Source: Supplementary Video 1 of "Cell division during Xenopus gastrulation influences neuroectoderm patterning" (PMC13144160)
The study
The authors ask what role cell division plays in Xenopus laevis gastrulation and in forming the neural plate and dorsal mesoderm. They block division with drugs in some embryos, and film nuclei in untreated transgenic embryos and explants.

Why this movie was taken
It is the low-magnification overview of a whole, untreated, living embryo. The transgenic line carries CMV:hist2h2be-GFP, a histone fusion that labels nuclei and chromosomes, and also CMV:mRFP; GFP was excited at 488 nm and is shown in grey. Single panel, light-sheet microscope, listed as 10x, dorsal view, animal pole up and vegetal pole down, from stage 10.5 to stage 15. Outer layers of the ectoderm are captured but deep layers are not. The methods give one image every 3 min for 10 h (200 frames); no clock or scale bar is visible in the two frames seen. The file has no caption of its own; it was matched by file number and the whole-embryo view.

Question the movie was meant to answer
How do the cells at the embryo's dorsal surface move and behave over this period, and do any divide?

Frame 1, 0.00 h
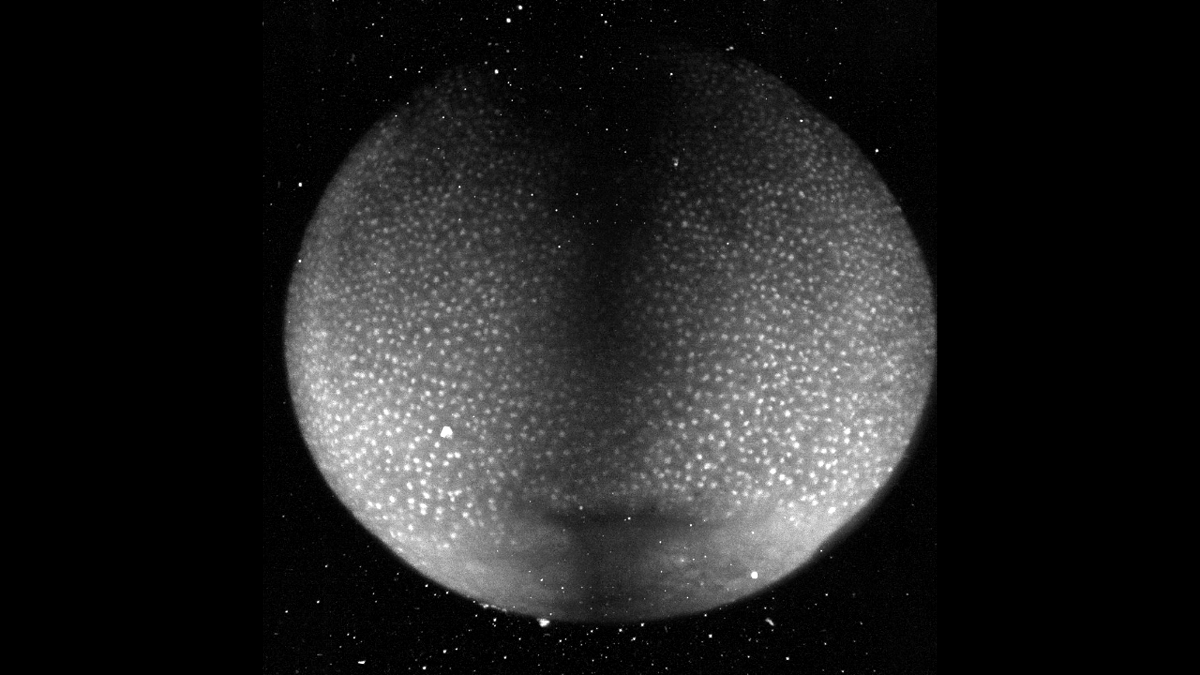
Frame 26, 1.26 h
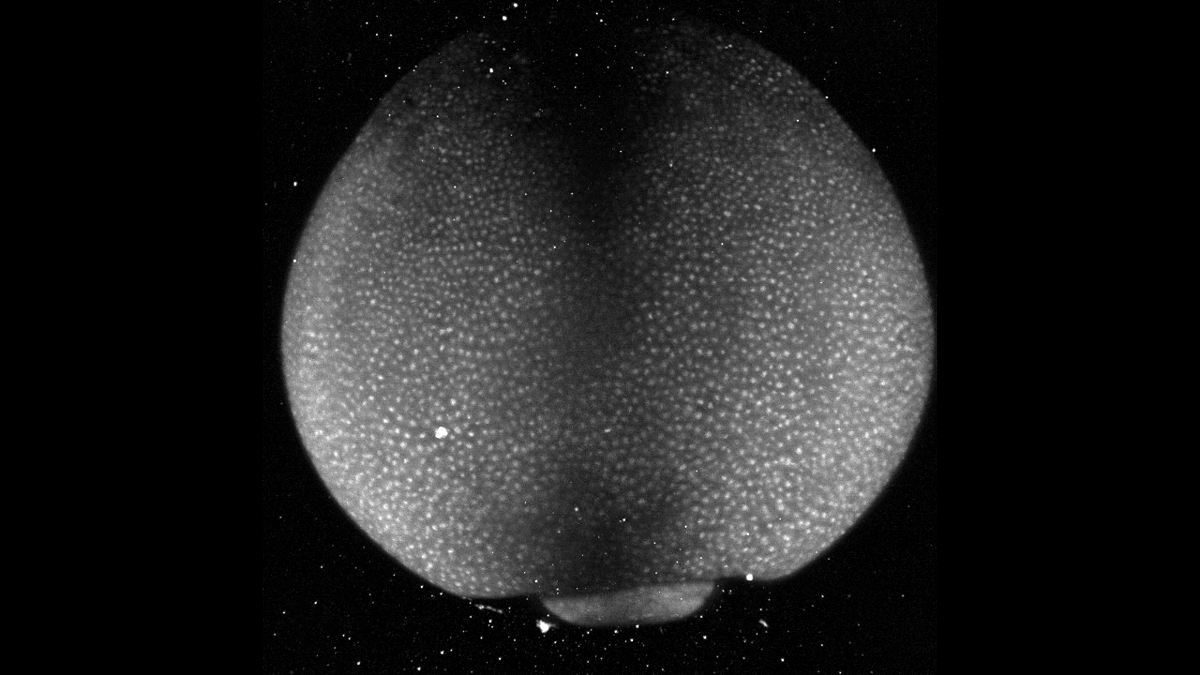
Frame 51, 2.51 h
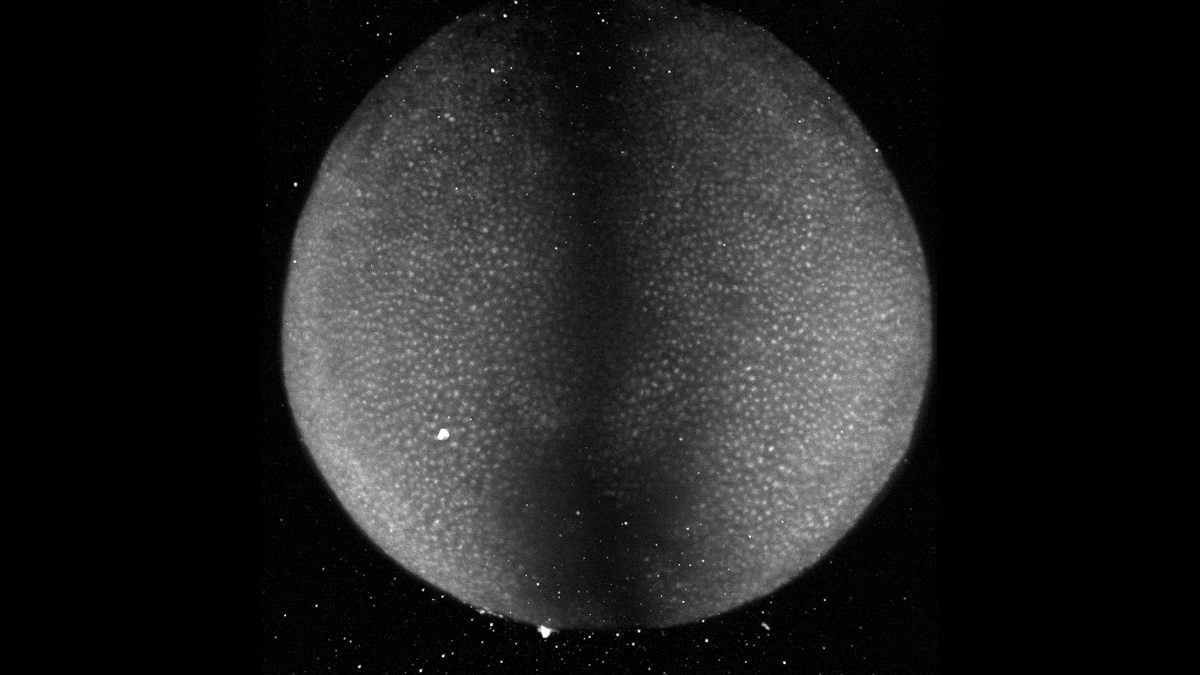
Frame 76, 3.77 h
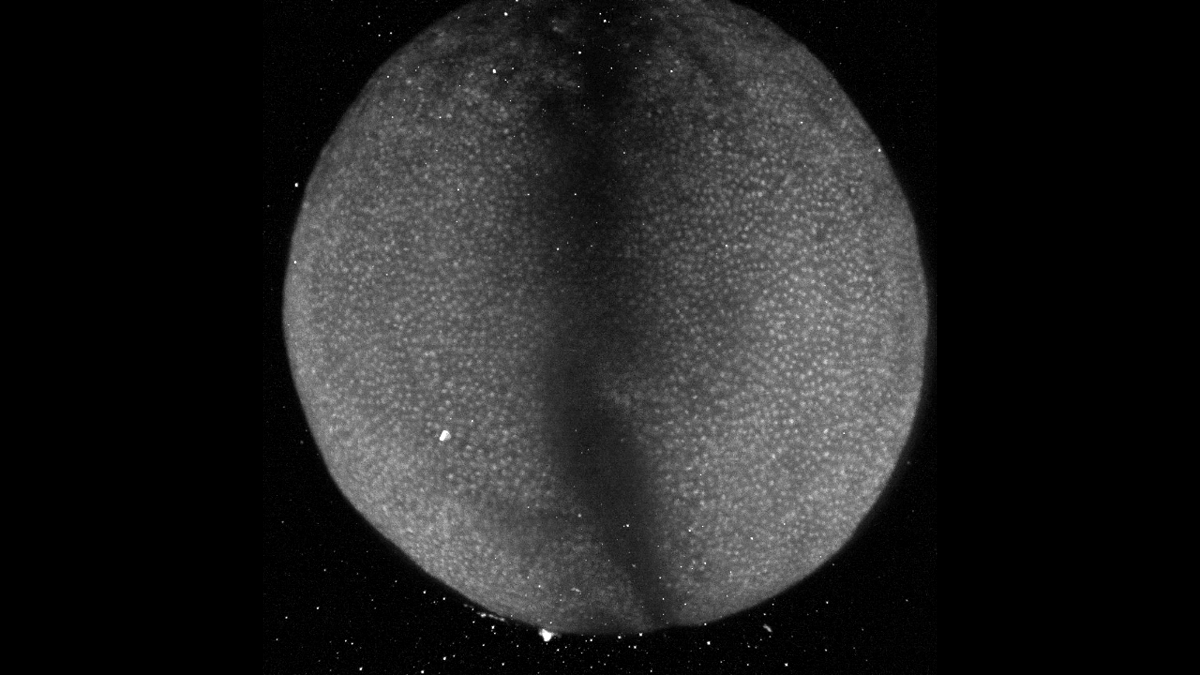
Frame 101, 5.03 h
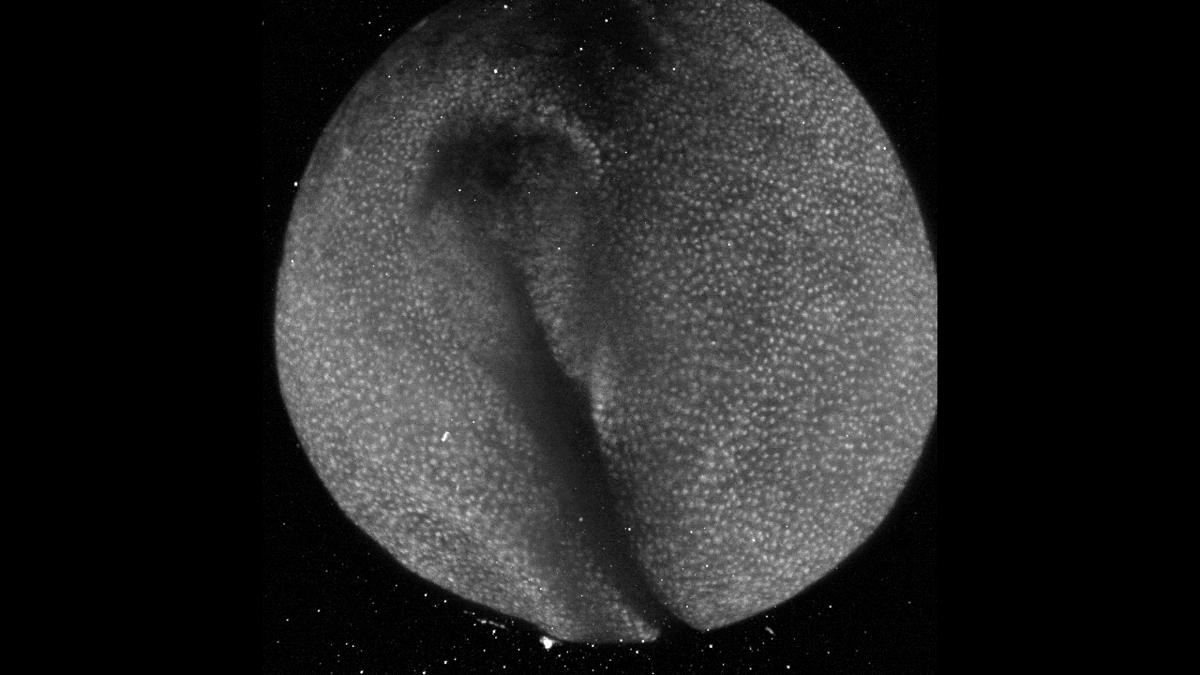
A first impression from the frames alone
Early divisions look like about one partly synchronous round, after which the sheet goes quiet. According to the notes, tracked flank patches go to about twice their starting number of nuclei by 2.26 h, mostly before 1.4 h, and plates that resolve into pairs then become undetectable. In the close-ups, large bright nuclei at 0 h give way to a finer, denser field by about 1.4 to 2 h, which then changes little. Doubling once and then stopping is what a residual, loosely synchronous cycle followed by a long interphase would give, and differs from a gradual decline in a random process. Whether each cell divides exactly once is inference, since the patches average over cells.

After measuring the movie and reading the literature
Frog ectoderm nuclei double early, then increase slows
In 24 of 24 tracked patches of this frog gastrula's outer sheet the visible nuclei rose (average about two-fold in 2.5 hours), but the summed rise slows without a clear stop, much like the decline in division the source paper plots for its other movies.

The deciding test, following individual cells through division in this movie, could not be done. At 10x my plate-to-pair detector equals its time-reversed control throughout, so neither synchrony nor the disappearance of plates can be judged here. What can be measured is the number of visible nuclei in moving patches.

That number rises in 24 of 24 flank patches, to 1.62x at 1.35 h and 2.04x at 2.5 h (range 1.56-2.84). The first reader's doubling is real on average. Silence afterwards is not established. At lenient thresholds the count keeps rising to 2.3-2.4x at 3.5 h; at the strictest it nearly stops. Relative nuclear contrast falls by about a third over the same period, so lost visibility is a likely contributor. A declining rate fits better than one doubling at four of four thresholds, but only narrowly at the strictest, and autocorrelation inflates these differences.

The 20x movies allow a better but imperfect test in one further embryo seen from three sides. Nuclear counts rise in all three to 1.60-1.69x at 2.5 h with no step. In Video 3, forward division events exceed the reversed control for most of the recording. First events on founder paths have quartiles of 0.7, 1.7 and 2.4 h, with a tail beyond 4 h. Against a gradual decline, net merged events in Video 3 fall by about two-thirds near 2.25 h, and up to about 44% of forward events may be false. The fall is not to zero, and the paper's hand counts do not drop so abruptly.

Of 205 selected founder paths followed for 5 h, 100 showed no event, 99 one and six two. Missed, false and broken events prevent reading this as true divisions per cell. Neighbouring events are weakly co-timed (596 v 480 expected), which regional rate differences could produce.

The source paper already reports the main time course. Its 6,081 hand-counted divisions stay near-level dorsally for four hours, decline earlier on the ventral flanks, and fall into neurulation (Fig. 5B). That speaks against one burst, although for the 20x embryo, not Video 1. The nearest separate study opened found mitosis still common at stage 14 with a lengthening cycle. Images 1, 3, 4 and 5 stayed unopened when the call limit was reached.

Video 1's blastopore leaves view by about 2 h, so this embryo may simply be further along when its count slows; that is inference. I conclude: doubling seen, slowing seen, synchronous round unsupported, cause untested.

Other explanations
1. One partly synchronous round, then a long interphase: about 10%. For: doubling, strict-threshold plateau, the Video 3 drop near 2.25 h, few second events (6 of 205 paths, where a Poisson of the same mean expects about 21), and weak local co-timing. Against: 0 of 3 other views show a step; first events spread over more than 4 h; paper's counts stay high for hours. Not excluded for Video 1, where single divisions are unreadable.
2. The apparent stop is mainly loss of visibility: about 10% as whole explanation, likely as a contributor. For: flattening sharpens with strictness, contrast falls by about a third. Against: growth also slows at the lenient threshold.
3. Emergence of deep nuclei or outline drift supplies much of the rise: about 5% as main cause; not quantified. The paper describes such intercalation.
4. Video 1 runs faster, so its slowing is the stage 12.5-13 fall: compatible with the best explanation; blastopore leaves view by about 2 h. Untested, since there is no stage clock.

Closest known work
Nearest: PMC13144160 (source; passages read, Fig. 5 viewed). Same transgenic line and stages; division rate declining through gastrulation. Differs: totals per area, no per-cell count or timing.
PMC4736028 (opened at passages): about 10% of X. laevis ectoderm cells mitotic at stage 10.5, 7.5% in neuroectoderm at stage 14, cell cycle lengthening. Fixed tissue.
PMC13334777 (opened, abstract only): X. laevis v X. tropicalis mitotic index; no fine time course seen.
PMC3994770, PMC5505860 (search abstracts only, not opened): synchrony is lost and cycles lengthen at the mid-blastula transition, before this movie.
Saka and Smith 2001, cited by the source, was not found by my search and not read.
Left as new: only the untested suggestion of about one division per cell with weak local co-timing.

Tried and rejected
- Split detector from new tracks: many false positives.
- Plate detector with jitter, three movies: no output returned; simplified in a check.
- Plate detector on the main movie: no excess over the reversed control.
- Major-axis control in Video 3 was as large as or larger than forward counts in most bins (40, 51, 51, 47, 61, 60... at threshold 0.3). I set it aside because neighbouring nuclei lie on that axis; this is a judgement, and it counts against the detector's specificity.
- Montages were judged by eye, not blinded; several of the 16 in a check are clear plates resolving into pairs, several are not.
- Video 4 plate events: control 41 rising to 196 against forward 136 to 208; one late bin negative. Not used for rates.
- Neighbour lag histogram: biased by track survival; replaced by the shuffle test. A planted strong synchrony was recovered (630 v 415 in Video 3), but the test cannot separate co-timing from regional rate gradients.
- Only 474 founder paths could be followed to frame 51 and 205 to frame 101, from about 1,100 starting nuclei in Video 3: a selected subset.
- No repeated frames or jumps flagged in Videos 2-5; main-movie differences vary smoothly over the relevant frames.

